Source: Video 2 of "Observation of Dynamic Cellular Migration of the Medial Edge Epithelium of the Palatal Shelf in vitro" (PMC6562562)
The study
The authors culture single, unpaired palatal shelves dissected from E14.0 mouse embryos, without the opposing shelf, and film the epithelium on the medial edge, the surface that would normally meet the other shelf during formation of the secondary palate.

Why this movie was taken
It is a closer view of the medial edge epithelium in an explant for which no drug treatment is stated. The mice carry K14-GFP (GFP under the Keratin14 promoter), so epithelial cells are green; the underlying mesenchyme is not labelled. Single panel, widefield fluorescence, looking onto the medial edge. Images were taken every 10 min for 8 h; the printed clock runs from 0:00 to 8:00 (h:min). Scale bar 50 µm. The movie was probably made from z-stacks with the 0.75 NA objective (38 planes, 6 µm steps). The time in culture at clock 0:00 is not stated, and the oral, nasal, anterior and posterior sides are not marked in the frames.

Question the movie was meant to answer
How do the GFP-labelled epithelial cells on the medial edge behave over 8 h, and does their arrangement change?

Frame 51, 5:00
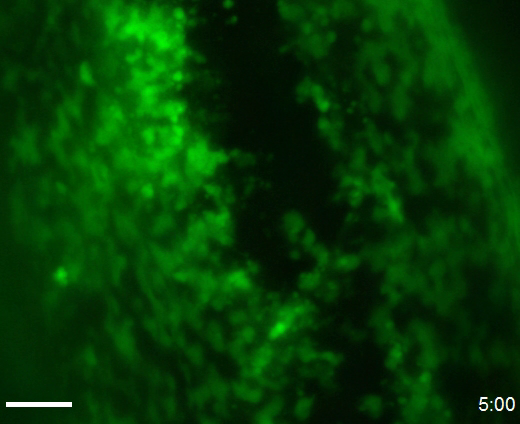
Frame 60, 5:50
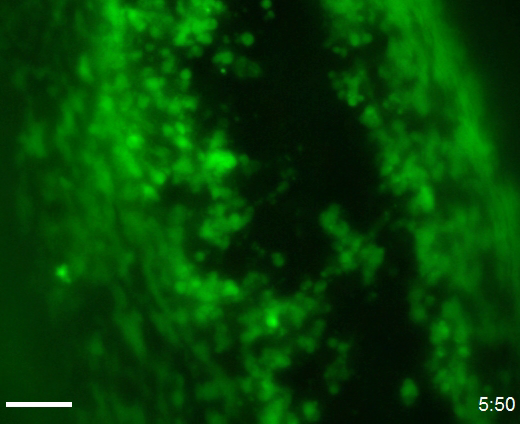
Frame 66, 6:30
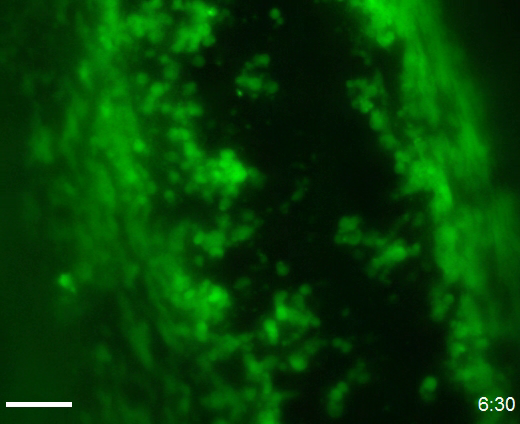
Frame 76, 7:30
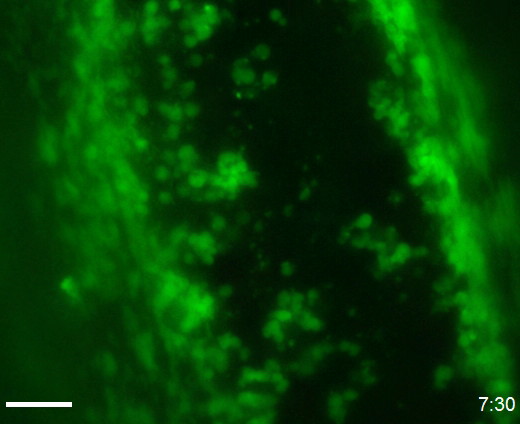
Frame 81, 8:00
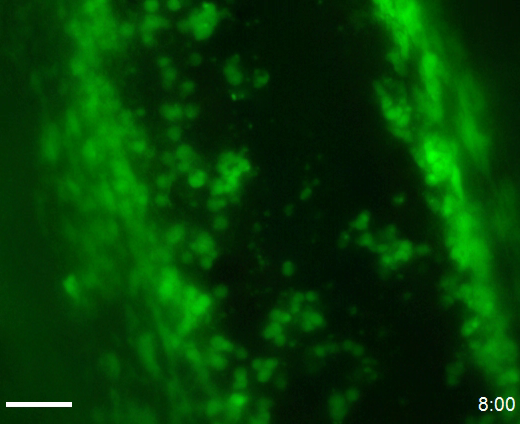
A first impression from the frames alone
A small isolated cell pair follows the retreating far side for nearly two hours with no visible link. Seen: from 5:10 a compact GFP-positive pair lies alone in the dark lower tract and moves roughly 40 µm toward the far side by 7:00, staying compact, with no strand resolved to the far band. The notes do not describe it. Inference: it is a good test of towing, because it moves without a visible tow. Invisible tethers, amoeboid crawling or transport on moving mesenchyme could all do this.

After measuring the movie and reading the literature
Isolated cell pair shares a wider drift
A small clump of epithelial cells on one cultured palate moves about 45 µm toward the far side with no visible link, but all 18 specks and clumps followed early in that period drift the same way, so it is more likely being carried than moving by itself, though the nearest specks do not keep step with it.

The pair is real. In 12 of 12 distinct images from 5:10 to 7:00 one compact GFP-positive object, apparently two touching cells, can be followed. It moves 42 µm toward the far side and 15 µm up the frame. It is only just alone: its rim stays 8-12 µm from the far band until 6:50, about a cell diameter, then closes to 2 µm and seems to touch by 8:00. No link is visible. Added strands of 4 counts would have been detected, against a pair peak of 75-106 counts; a dimmer or unlabelled tether would not.

Is it a good test of towing? Not by itself, because it does not travel alone. In 5:10-6:20, 18 of 18 tracked specks and clumps drift the same way at 12-42 µm/h. Two large islands and a clump of the far band move 26-33 µm. The left tissue and outer right band move only 2-11 µm, so this is not the stage. A flow fitted to debris predicts the pair's total displacement to 5.7 µm; the same test on 29 held-out tracks has a median error of 4.8 µm.

The result against this reading matters. The match is in totals, not in timing. From 5:10 to 5:50 the pair moves about 20 µm while the nearest mote moves 9 µm; the mote catches up later, and their steps are uncorrelated (r=-0.01; with the fitted flow r=0.51). The pair's timing looks more like that of the band beside it: five band patches move 33-48 µm over 5:10-6:50 against 40 µm for the pair, and its distance from the edge varies by only 3 µm. Both local carriage and an unseen coupling to the band predict this. Carriage remains likelier, about 65%, since distant debris also drifts. Coupling and crawling remain open.

What is seen is shared motion in one explant. What carries it is untested: the mesenchyme is unlabelled, and spreading, bulging or rolling would look alike.

I did not find the drift in Video_1 or in ROCK-inhibited Video_3, where specks are nearly still; I did not identify an equivalent pair there.

The source paper says leftover cells move randomly and names mesenchymal pushing as a possible force. All its figures were viewed; none plots tracks or could be matched to this pair. In the fused palate, detached islands are reported to migrate collectively and join surface epithelium. What is left here is modest: in this movie, motion toward the far side needs a debris reference before it is called migration or towing.

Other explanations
1. Coupling to the far band by an unseen tether or contact (about 20%). For: centroid-to-edge distance stays 15.5-18.9 µm over 5:10-6:50; step pattern resembles band patches beside it. Against: no strand above 2-4 counts; debris farther away moves too. Local carriage next to the band predicts the same constancy, so these data cannot separate them.
2. Own crawling as main cause (about 13%). For: early lead over the left mote, 5.6 µm extra upward motion, late closure of the gap. Against: totals lie within held-out error.
3. Rigid stage drift or mis-linked cells (about 2%): against, checks.
Rolling or tilting of a curved shelf is a possible form of the shared motion, not a rival: outer silhouette moves left after 5:00.

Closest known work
Nearest opened: PMC6562562 (source; full text and all figures): same movie, leftover cells called random movers, passive pushing as a hypothesis. Left as new: a debris reference showing aligned, not random, motion in 5:10-6:20 of this one movie.
PMC9188751 (opened at passages): live imaging of nine epithelial islands from four embryos (Fig. 4, 'Epithelial island cells migrate collectively'); islands near the surface contact and coalesce with surface epithelium. Same: detached group ends at the edge epithelium. Differs: fused palate, within mesenchyme, read as active actomyosin-dependent migration; this counts for rival 2.
PMC4388528 (opened at passages): coordinated displacement of seam cells, mesenchyme tracked and less directed; this counts mildly against a mesenchymal carrier, in a different (paired) setting.
PMC7566916 (opened at passages): nasal septum, no exposure.
PMC5013070 (not opened; abstract opening only): mesenchymal remodelling during shelf elevation. PMC11285874 (not opened): convection and migration in cell aggregates.

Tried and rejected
Stage drift: rejected. First left-cell tracker hit its window border; replaced. My earlier claim that everything in the tract moves with the pair and slows at the same time was too wide: left neighbours lag by about 11 µm over 5:10-5:50.
Measurements that went against carriage elsewhere: upper island 6:20-7:30 moved -5.3 µm, flow +2.2; lower island +12.9, flow 6.4; far-band clump +11.4, flow 5.9; left-band clump 13.6, flow 20.1 (5:10-6:20). Held-out errors reach about 13 µm for one mote.
Poor back-tracks not used as evidence: clump (334,403), mote (345,310) (correlations 0.09, 0.4); spot (360,330) and clump (335,355) (0.45, 0.57, erratic).
Other movies: median x speed 0.0 µm/h in Video_1 and -1.2 in Video_3, but these tracks include some band cells; direction order returned nan. Video_1 islands move 0-10 µm per 100 min; added 41 µm shift recovered as 32 µm, in keeping with that island's own -9 µm.

